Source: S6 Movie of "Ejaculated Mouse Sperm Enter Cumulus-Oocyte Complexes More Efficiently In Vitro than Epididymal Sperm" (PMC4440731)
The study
The authors collect sperm from the cauda epididymis of CD1 mice, or ejaculated sperm from the uterus of just-mated females, incubate them in capacitating medium, and compare their movement, acrosomes, protein phosphorylation and entry into cumulus-oocyte complexes.

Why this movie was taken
Epididymal sperm can carry a cytoplasmic droplet on the flagellum, which is shed around ejaculation, and the authors considered whether it affects flagellar bending. The movie shows hyperactivated epididymal sperm, some with droplets. Mouse sperm heads are hooked; the large dominant bend can be toward the side of the hook (pro-hook) or the opposite side (anti-hook). No fluorescent marker is described. The methods describe sperm between slide and coverslip (about 20 µm deep, agarose-coated to limit sticking), filmed with a 10x negative phase contrast objective at 60 frames/s; that this clip used exactly these settings is presumed. Single panel; incubation time, playback speed and scale are not given.

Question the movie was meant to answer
How do the flagella of epididymal sperm carrying a droplet bend, relative to the hook of the head?

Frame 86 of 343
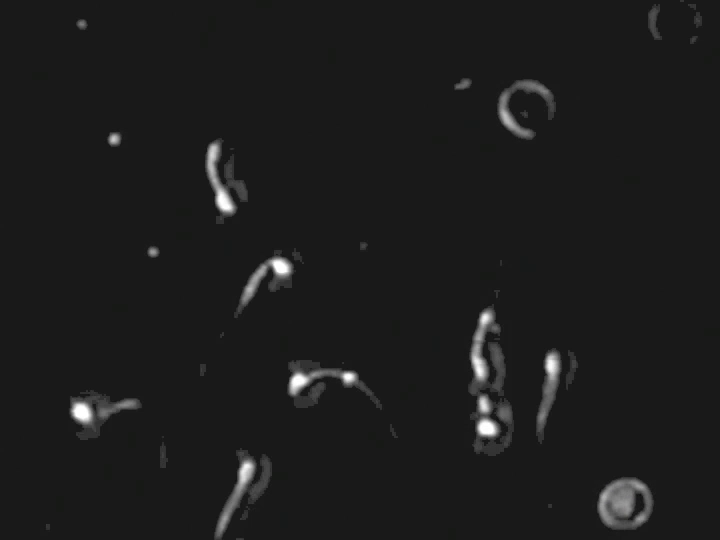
These are mouse sperm from the cauda epididymis, each with a hooked head, a thick mitochondria-packed midpiece and a long tapering principal piece. Axonemal dyneins slide microtubule doublets along the flagellum to bend it. In capacitating sperm, calcium entry through CatSper channels is known to make that bending deeper and more asymmetric (hyperactivation), with one dominant bend toward or away from the hook. Some cauda sperm still carry a cytoplasmic droplet, a remnant of spermatid cytoplasm, typically at the midpiece–principal piece junction. The experiment asks which way flagella bearing this remnant bend, since the droplet might alter local stiffness, drag or signalling.

The clearest candidate carrier, at lower centre, has a compact bright swelling well behind its head, where the thick proximal flagellum gives way to a thinner, fainter tail. That position fits a droplet, and the midpiece between head and swelling is arched. A neighbour without an obvious swelling bends sharply just behind its head, so strong proximal curvature is not confined to the candidate carrier. The small free spheres could be shed droplets, but nothing here establishes that. Hooks are not clearly resolved, so bend direction cannot yet be assigned, and a single frame cannot show beating or confirm hyperactivation.

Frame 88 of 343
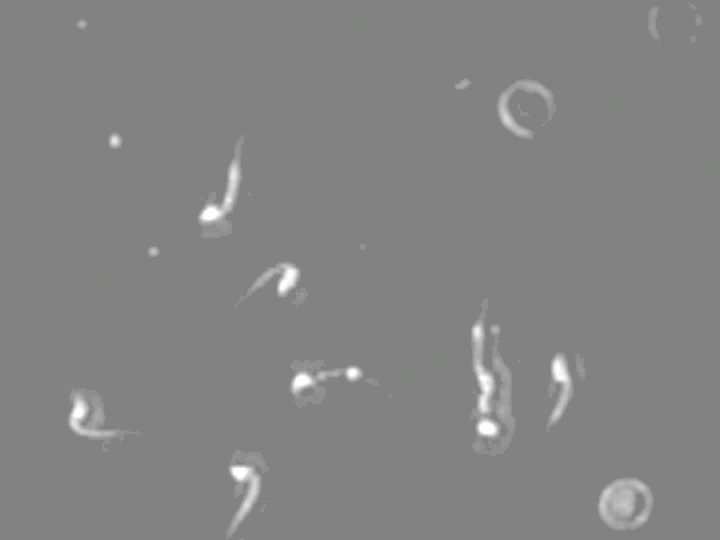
The flagella have passed through different phases of their beat while the heads have moved little, so much of the dynein work here is re-bending and swinging the cells, with little net travel. The candidate droplet carrier has relaxed its arched midpiece to nearly straight. Its swelling stays attached behind the head, as expected for a droplet rather than a passing particle, and the remnant evidently does not lock the midpiece in one curve.

Neighbouring cells have bent more sharply near the neck. The upper sperm's proximal curvature appears reversed, and the lower sperm's nearly straight neck is now strongly angled. Such deep bends fit hyperactivation, but repeated cycles are needed to show asymmetry.

The cells keep beating while the background brightens; one image is simply repeated during the fade, so the brief stillness is not a pause in the beat, and beat rate cannot be judged from so few poses. The hooks remain unresolved, leaving pro- or anti-hook bending open.

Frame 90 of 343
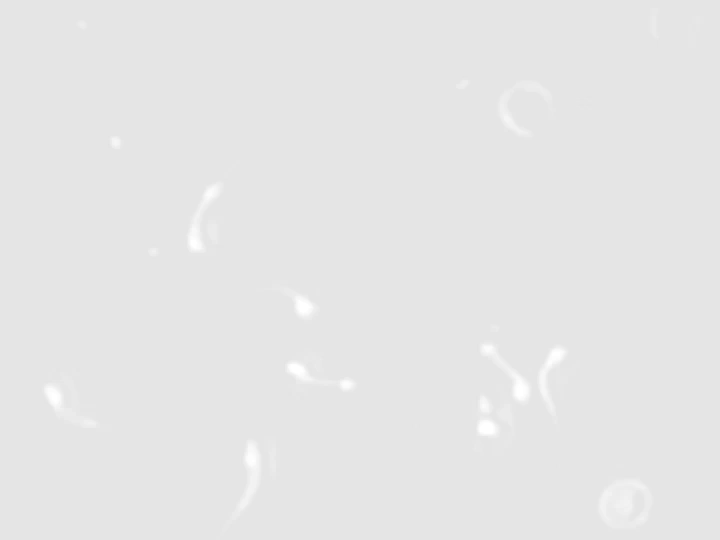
The flagella are unwinding their deep proximal bends, and at least one has gone on into the opposite bend, as expected when dynein activity switches between opposing sides of the axoneme. The hairpinned sperm above the droplet carrier opens at the neck, the lowest sperm straightens its angled neck, and the rightmost sperm reverses its bow. Heads pivot as flagella straighten, with little net travel.

The droplet carrier's head and flagellum rotate relative to each other, and its midpiece goes from nearly straight to gently curved the other way from its first arch. Its swelling stays on the end of the midpiece, so it is still riding on a bending flagellum. To its right, a sperm that overlay two immobile bright bodies swings clear of them and reveals a similar swelling at the far end of a slender midpiece, probably a second droplet. The upper sperm now also shows a swelling where its midpiece meets the thinner tail, so several of these cells probably carry droplets.

Poses keep changing as the field brightens, although the fade hides the thin tails, and pro- or anti-hook direction remains unresolved.

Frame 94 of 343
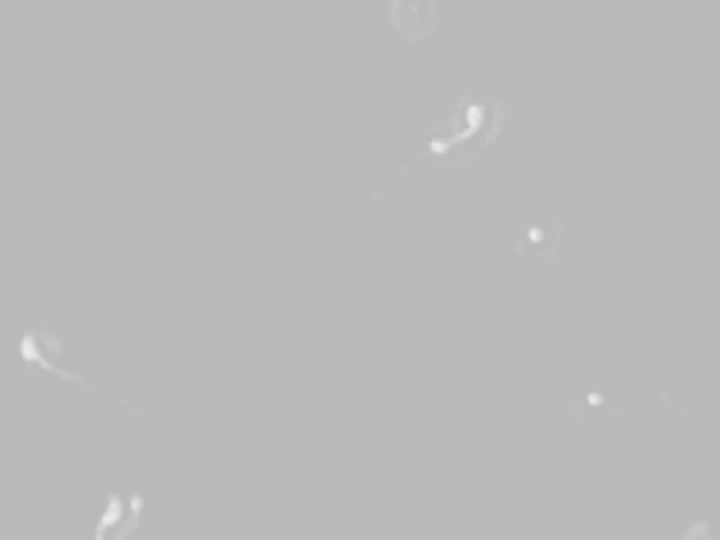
This is a cut to another group of sperm, so the earlier cells have not swum away and their bends cannot be followed further. The upper sperm is a clear droplet candidate: its midpiece bends sharply just behind the head and ends in a compact swelling, with a faint, thinner tail continuing beyond. That places the swelling near the midpiece–principal piece junction, the commonest site for mouse epididymal droplets (PMC3796460), and it strengthens the case that a retained droplet does not prevent deep bending near the neck.

At the lower edge, a head and a small sphere lie side by side. They could belong to one folded cell or be a sperm beside a loose sphere; this view cannot separate the two. The left sperm curves proximally without an obvious swelling. Two free spheres match the attached swellings in size, so they may be shed droplets.

The picture is fading in and one image is repeated, so beating cannot be judged, and the unresolved hooks leave bend direction open.

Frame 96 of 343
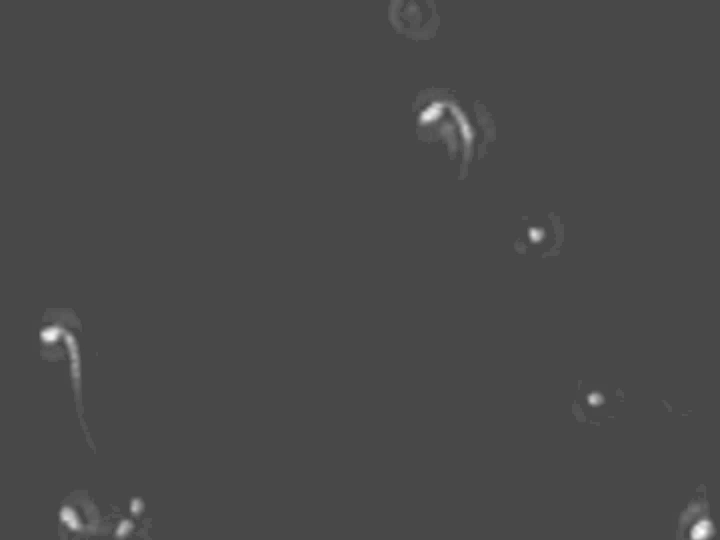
The sperm are beating strongly at the neck, and the left cell shows a bend reversal. Its proximal flagellum goes from curving one way, through nearly straight, to a roughly right-angled bend the other way, while the distal tail still curves in the old sense. That fits dynein activity switching sides near the base while the older bend travels tipward.

The upper droplet carrier instead deepens the same bend, its head swinging toward its own flagellum. Its swelling stays at the end of the midpiece but stands out less in this pose, which focus or flagellar tilt can explain, so the droplet reading stands.

At the lower edge, the cell shifts away while the small sphere stays behind, so the two are separate and the sphere is free. A separate swelling now sits at the end of that cell's faint midpiece, making it another droplet candidate. The hooks remain unresolved.

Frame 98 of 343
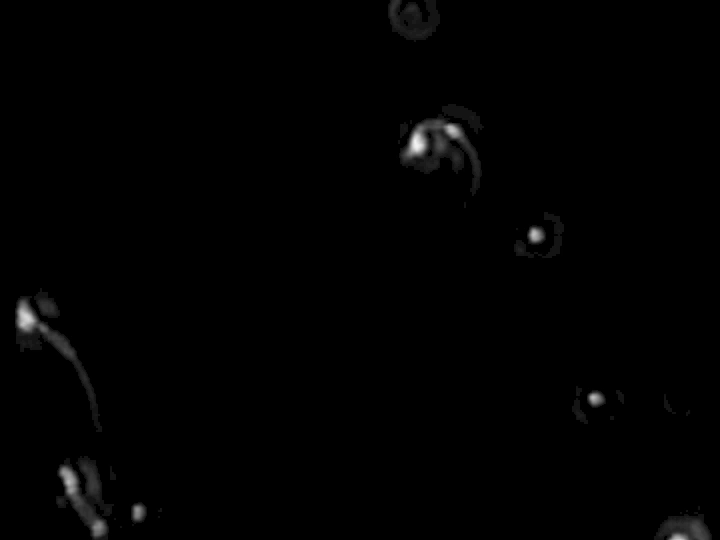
The droplet candidates are carrying their swellings through active midpiece bending. At the lower edge, the cell's midpiece opens from a sharp turn behind the head to nearly straight, and its end swelling moves with it at about the same distance from the head while the free sphere stays behind. That is strong evidence of an attached droplet.

The upper sperm curls further, its midpiece arching from the head to a compact swelling that is again distinct, with a thinner tail beyond. Its head now tapers to a point facing away from the inside of the arch. If that point is the hook, the bend is anti-hook, but one blurred view cannot settle it.

The left sperm's near-right-angled neck bend has become a broader curve farther along the flagellum, consistent with dynein-driven sliding passing the bend tipward. The darkening picture may hide thin distal tails.

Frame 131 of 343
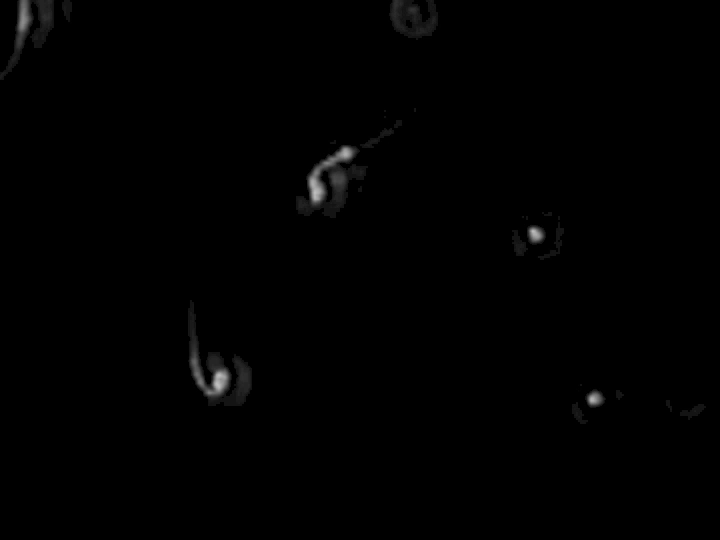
The upper droplet carrier settles into a rapid, asymmetric midpiece beat, the pattern expected of hyperactivation. About every five frames its midpiece arches deeply to one side, by roughly a fifth of the midpiece's length or more, and between these bends it swings only about half as far the other way. The deep bends, about seven in this stretch, all fall on the same side, so one set of axonemal dyneins probably drives the larger bend, with a weaker return stroke. The swelling stays at the end of the midpiece throughout, so the attached droplet permits repeated bending and reversal at this site.

The droplet-free sperm at left beats at a similar rate and also one-sidedly: bends of roughly 50 to 100 degrees near the neck, always in one sense, alternate with shallower returns. A droplet is therefore not needed for this asymmetry. This cell travels about four midpiece lengths along a curved path that turns its head around, while the carrier advances about two; one pair cannot show that droplets slow sperm.

The lower-edge carrier leaves with its swelling while the free sphere drifts separately. Without a resolved hook, these bends still cannot be called pro- or anti-hook.

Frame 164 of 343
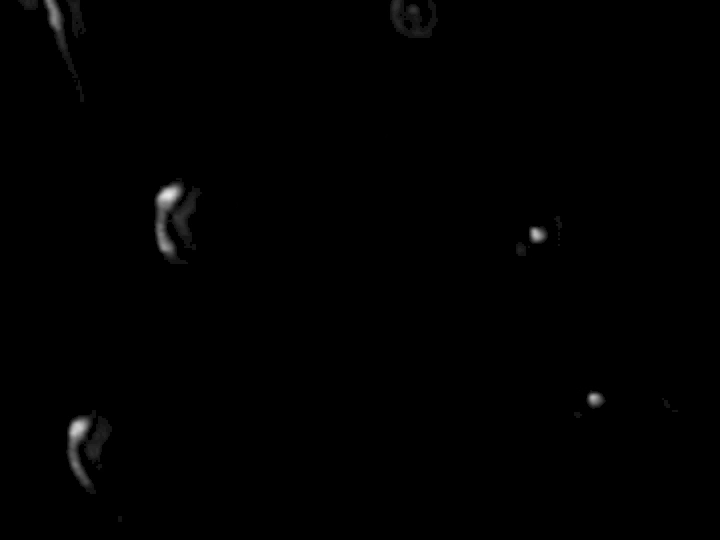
Both cells keep swimming with the same one-sided beat, and neither changes its dominant side. The droplet carrier makes about six deep bends, all toward the side it already favoured, with a clear but smaller opposite bend between them; the last view simply catches one of these return strokes. Its midpiece dims briefly as it sweeps through straight in almost every cycle, as expected if it leaves focus, blurs or rocks slightly with each beat. In other mouse sperm, such a once-per-beat rocking is an attempted roll that often fails (PMC4354980). The swelling stays at the midpiece end, so the droplet permits deep bending and reversal again and again.

The droplet-free sperm also beats about six times, its neck folding repeatedly in the same sense and opening or bowing shallowly the other way between folds. Its repeated bends to one side go with a curved path that turns it through about half a circle, in the same rotational sense as the carrier's gentler turn.

The two cells advance about equally here, so the carrier is not consistently the slower one. The free spheres stay put, and unresolved hooks leave bend direction open.

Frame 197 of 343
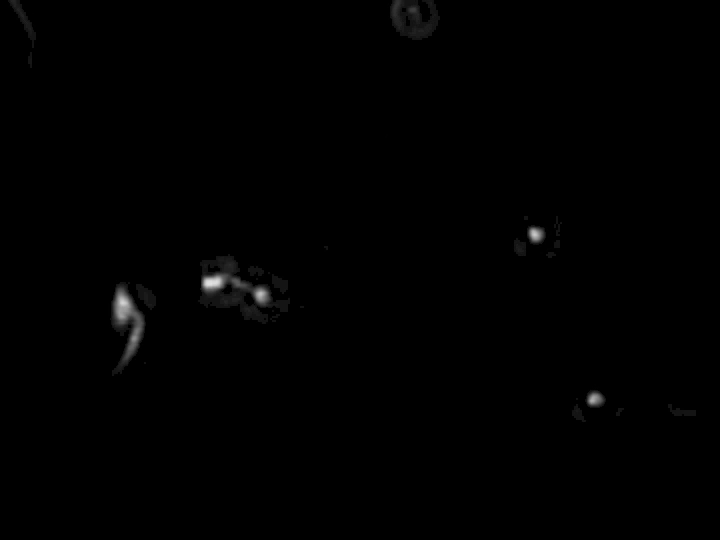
The droplet carrier spends this interval circling: its body swings through more than three quarters of a turn, so much of its effort goes into turning. It keeps beating all the while, about every five frames, with the deeper bend on the same side as before and return strokes that at times come close to it in depth. The turn is therefore built from many asymmetric beats and not from one sustained bend. It keeps the same dominant side and the same turning direction, which argues against a lasting roll of the cell, because in other mouse sperm a completed roll reverses the circling (PMC4354980). The swelling stays at the midpiece end throughout, with a thinner tail sometimes visible beyond.

Midway, the head appears crescent-shaped during a deep bend, its hollow facing away from the inside of the bend. If the hollow marks the hook side, this bend is anti-hook; blur keeps this tentative.

The droplet-free sperm straightens its course and advances head-first. Its deep neck bends, about six of them, still fall on the side it favoured earlier, with near-straight or shallow opposite poses between, so its asymmetry also persists without revealing hook direction.

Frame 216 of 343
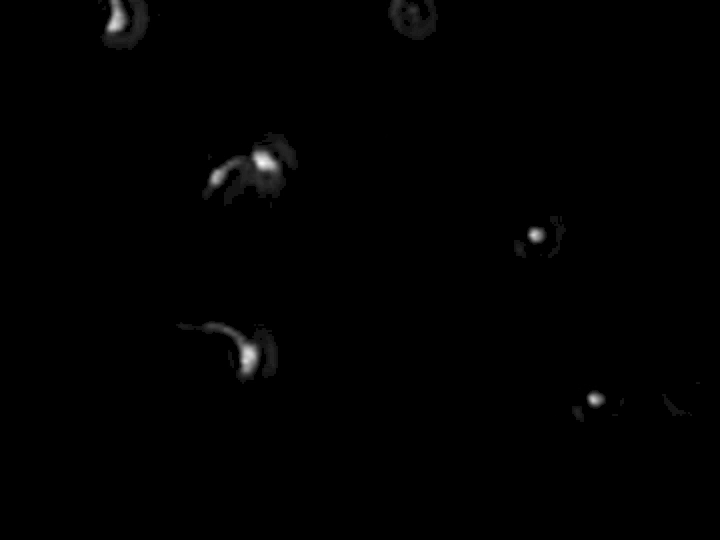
Both sperm keep beating rapidly, with the deeper bend still on the side each has favoured. The droplet carrier folds deeply as the two cells pass, whips into a shallower opposite curve, and repeats this cycle several times, ending on a return stroke. Its head swings from side to side while the cell makes clear net progress, so the droplet evidently permits alternating dynein-driven bends. Midway, a thinner tail continues past the swelling, which supports placement near the midpiece–principal piece junction.

The droplet-free sperm alternates too, bending at the neck toward its usual side, passing through nearly straight and bowing the other way at the end, and it covers a similar distance. The two images overlap as the cells cross, then separate, so any contact did not make them stick.

In one of its deep bends, the carrier's head looks crescent-shaped, with the hollow facing away from the inside of the midpiece bend. That again hints at anti-hook bending, but a sharp neck angle could look the same.

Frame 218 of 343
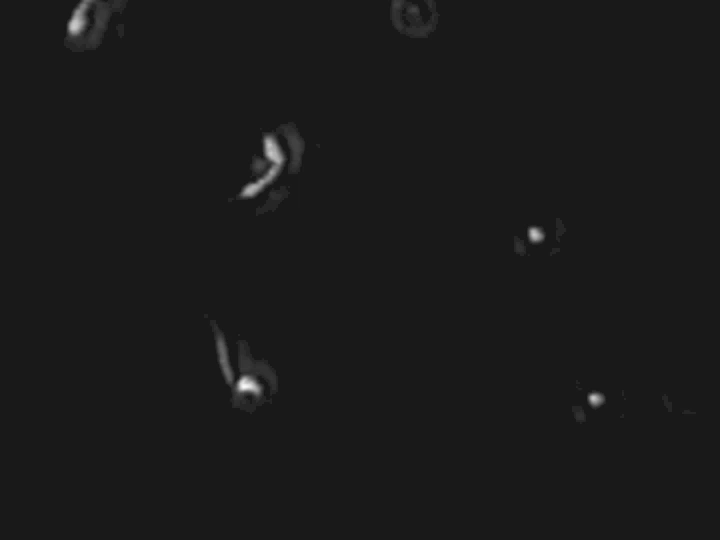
Both central sperm have thrown their midpieces into the opposite bend, as expected if dynein activity has switched between opposing sides of the axoneme. The droplet carrier's head swings through more than a right angle, with its midpiece now leading from a sharp neck angle to the swelling. The swelling looks more elongated but keeps about the same distance from the head, so it is still riding on the flagellum. In the droplet-free cell, bending is now concentrated at the neck, leaving the midpiece nearly straight. Both cells reverse, so this gives no sign that the droplet impedes reversal, although rolling could contribute.

The droplet-free head now looks crescent-shaped, its hollow facing away from the inside of the neck bend. If the hollow marks the hook side, this bend is anti-hook in a cell without an obvious droplet, but head tilt or the phase halo could mimic that shape. The free spheres stay put, and the brightening background may hide the thin distal tails.

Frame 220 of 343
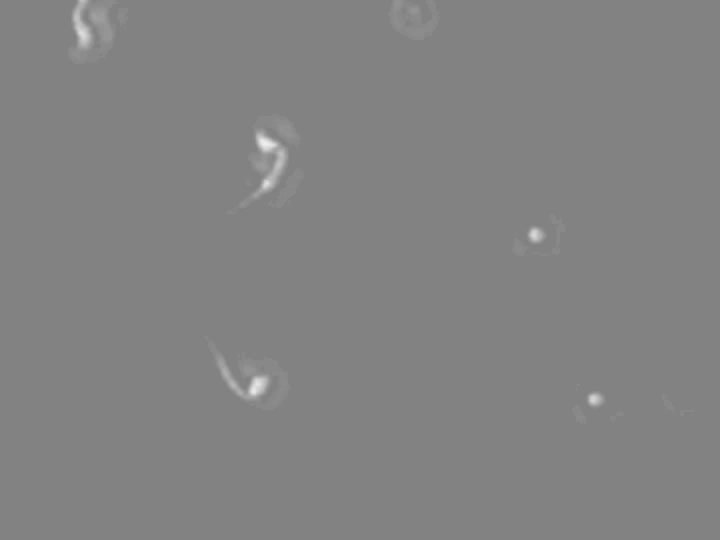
Both central sperm are deepening bends they had already begun, with no reversal here, as expected if the dyneins driving each bend stay active. In the droplet carrier, the head swings further toward its flagellum, sharpening the neck angle, while the midpiece stays arched the same way. Its swelling is compact again with a thinner tail beyond, so the elongation I noted last time was probably orientation or focus. The droplet sits beyond the most strongly curved segment and evidently does not stop the neck from bending.

In the droplet-free sperm, the head also swings toward the flagellum, and the previously straight midpiece now curves the same way. That suggests doublet sliding is spreading tipward from the neck. Its head no longer looks crescent-shaped although the bend has deepened in the same sense, so my anti-hook hint for this cell is weakened. The hooks remain unresolved.

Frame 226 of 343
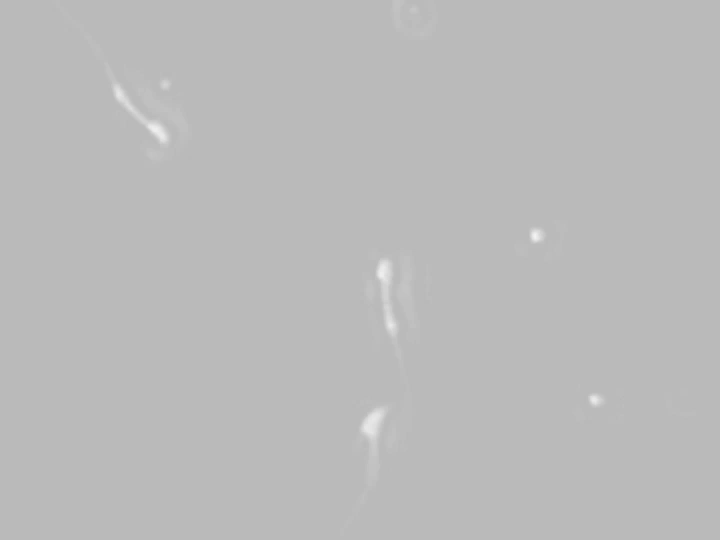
All three sperm are relaxing deep neck bends as doublet sliding moves tipward. After a fade, the middle and upper-left cells open from sharp neck angles to nearly straight, each with a compact swelling at the midpiece end and a thinner tail beyond. These are two droplet candidates, both able to bend and straighten the midpiece ahead of the swelling.

The lower cell, which has no obvious swelling, opens a near-hairpin and advances head-first. Its midpiece is now straight while curvature in the original sense persists farther down the tail, as expected of a propagating bend. Its head shows the clearest hook-like taper so far, pointing away from the inside of that bend. This favours anti-hook bending, provided the cell did not roll, and it would mean a droplet is not required for it.

The free spheres have not moved, so this is the same field, but the fade hides how the sperm reached these positions. The middle and lower cells may be the earlier pair, though this is unproven.

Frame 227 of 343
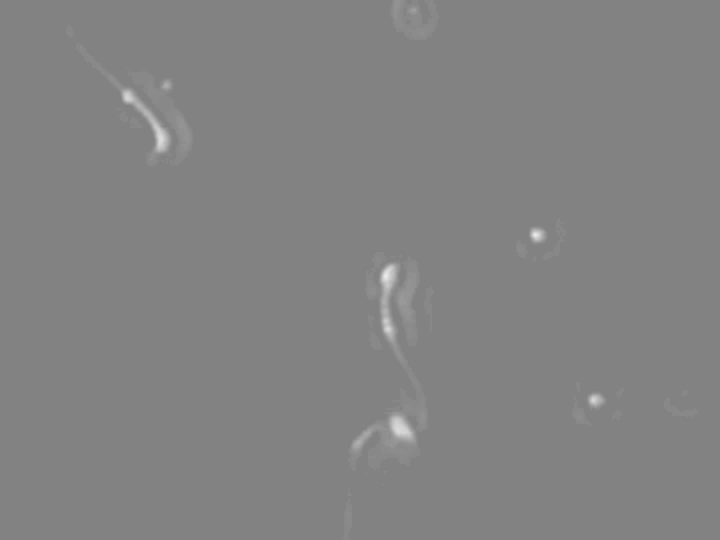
All three sperm have now reversed their proximal bends, as expected when dynein activity switches to the opposite side of the axoneme. The upper-left carrier's midpiece, slightly curved one way before, now arches the other way with its compact swelling still at the end, so a retained droplet again fails to block reversal. In the middle cell, the once nearly straight midpiece curves opposite to its principal piece. That S-shape suggests a new basal bend following an older one tipward, though its swelling is less distinct here.

The lower cell makes the largest reversal: its head swings through roughly a right angle and its midpiece arches strongly from the neck. If it has not rolled, this bend is toward the side where its hook-like taper pointed, making it pro-hook and weakening my anti-hook preference for this cell. The taper no longer reads as a hook, so a roll remains possible. Its head also lies beside the middle cell's tail, so contact could have contributed to the turn.

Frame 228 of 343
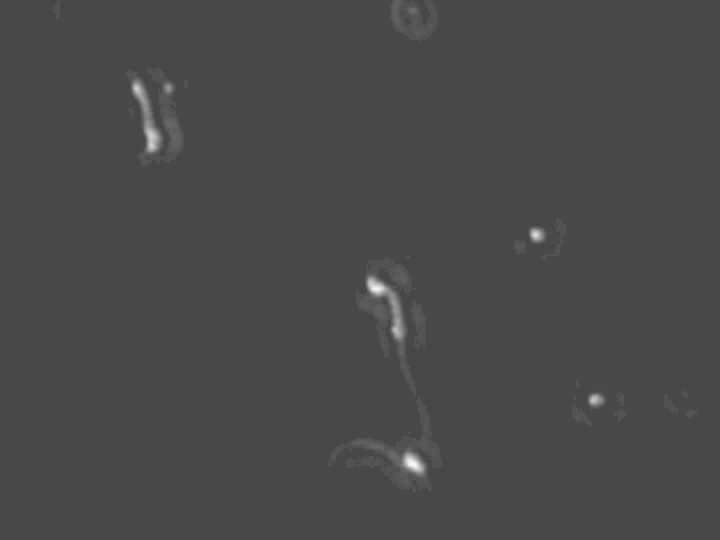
The middle droplet carrier reverses its proximal bend again, consistent with dynein activity switching sides of the axoneme. Its head swings through roughly a right angle, making a sharp neck bend, and its midpiece now curves opposite to its previous arch while the principal piece changes much less, so the reversal is concentrated near the base. The compact swelling at the midpiece end is distinct again, so its faintness last time was probably focus or orientation, and a deep bend forms ahead of it.

The lower cell slides forward head-first past the middle cell's tail. Its neck opens while a broader arch of the same sense lies farther back along the flagellum, as expected of tipward bend propagation. Contact has not trapped it. The upper-left carrier's midpiece relaxes to nearly straight.

The middle head's outline does not resolve a hook, so pro- or anti-hook direction remains open. The darkening field may hide the upper-left cell's distal tail.

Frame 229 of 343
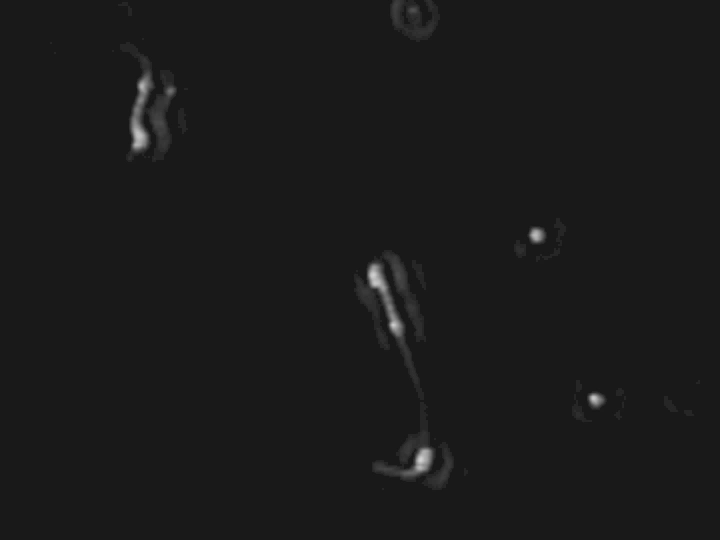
The lower and upper-left sperm start new, opposite bends near the base, while the middle carrier recovers from its sharp neck bend, so dynein activity is probably changing sides at different times in each cell. The lower cell's head swings through roughly a right angle or more, and its proximal flagellum turns from an arch of one sense to a neck bend of the other. Its turn happens beside the middle cell's tail, so contact could contribute.

The upper-left carrier's nearly straight midpiece now bows the opposite way, while the tail beyond its swelling, visible again, curves in the other sense. That S-shape fits a new basal bend following an older one tipward across the droplet region, evidence that the remnant does not block propagation.

The middle carrier's head swings into line with its straightened midpiece, its compact swelling still at the end, and it edges forward slightly. With no hook resolved and the field darkening, these reversals cannot be assigned as pro- or anti-hook, and rolling remains possible.

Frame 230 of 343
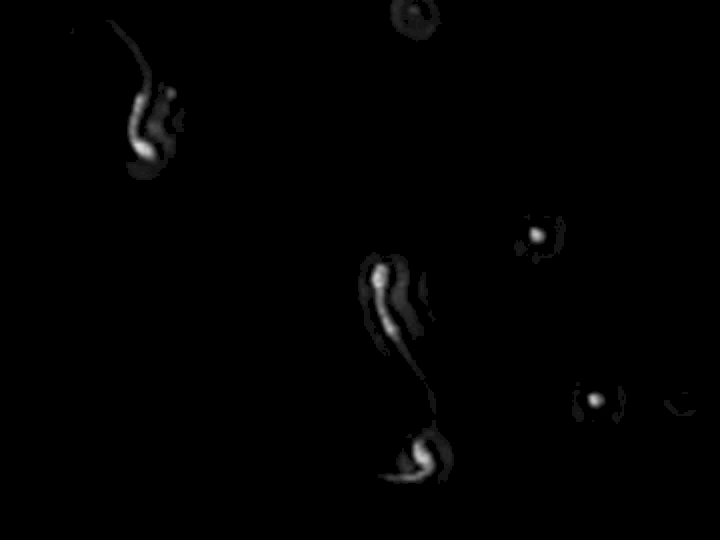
The upper-left and lower sperm deepen the basal bends they had just begun, as expected if the same set of dyneins stays active through this part of the stroke. The upper-left carrier's head swings across its neck and its midpiece arches more strongly, while the principal piece, now visible farther out, curves the other way. Opposite bends therefore still meet near the droplet region, and the cell slips slightly head-first.

The lower cell's head folds toward its own flagellum, turning a roughly right-angled neck into a tight bend. The middle carrier, straight a moment ago, starts a gentle midpiece bow opposite to its principal piece, probably a new basal bend.

Both carriers' swellings stay at the midpiece end, where the thinner tail begins. They are smaller and less bright than the heads but still stand out from the midpiece, so they remain good droplet candidates. No head resolves a hook, so these bends still cannot be called pro- or anti-hook.

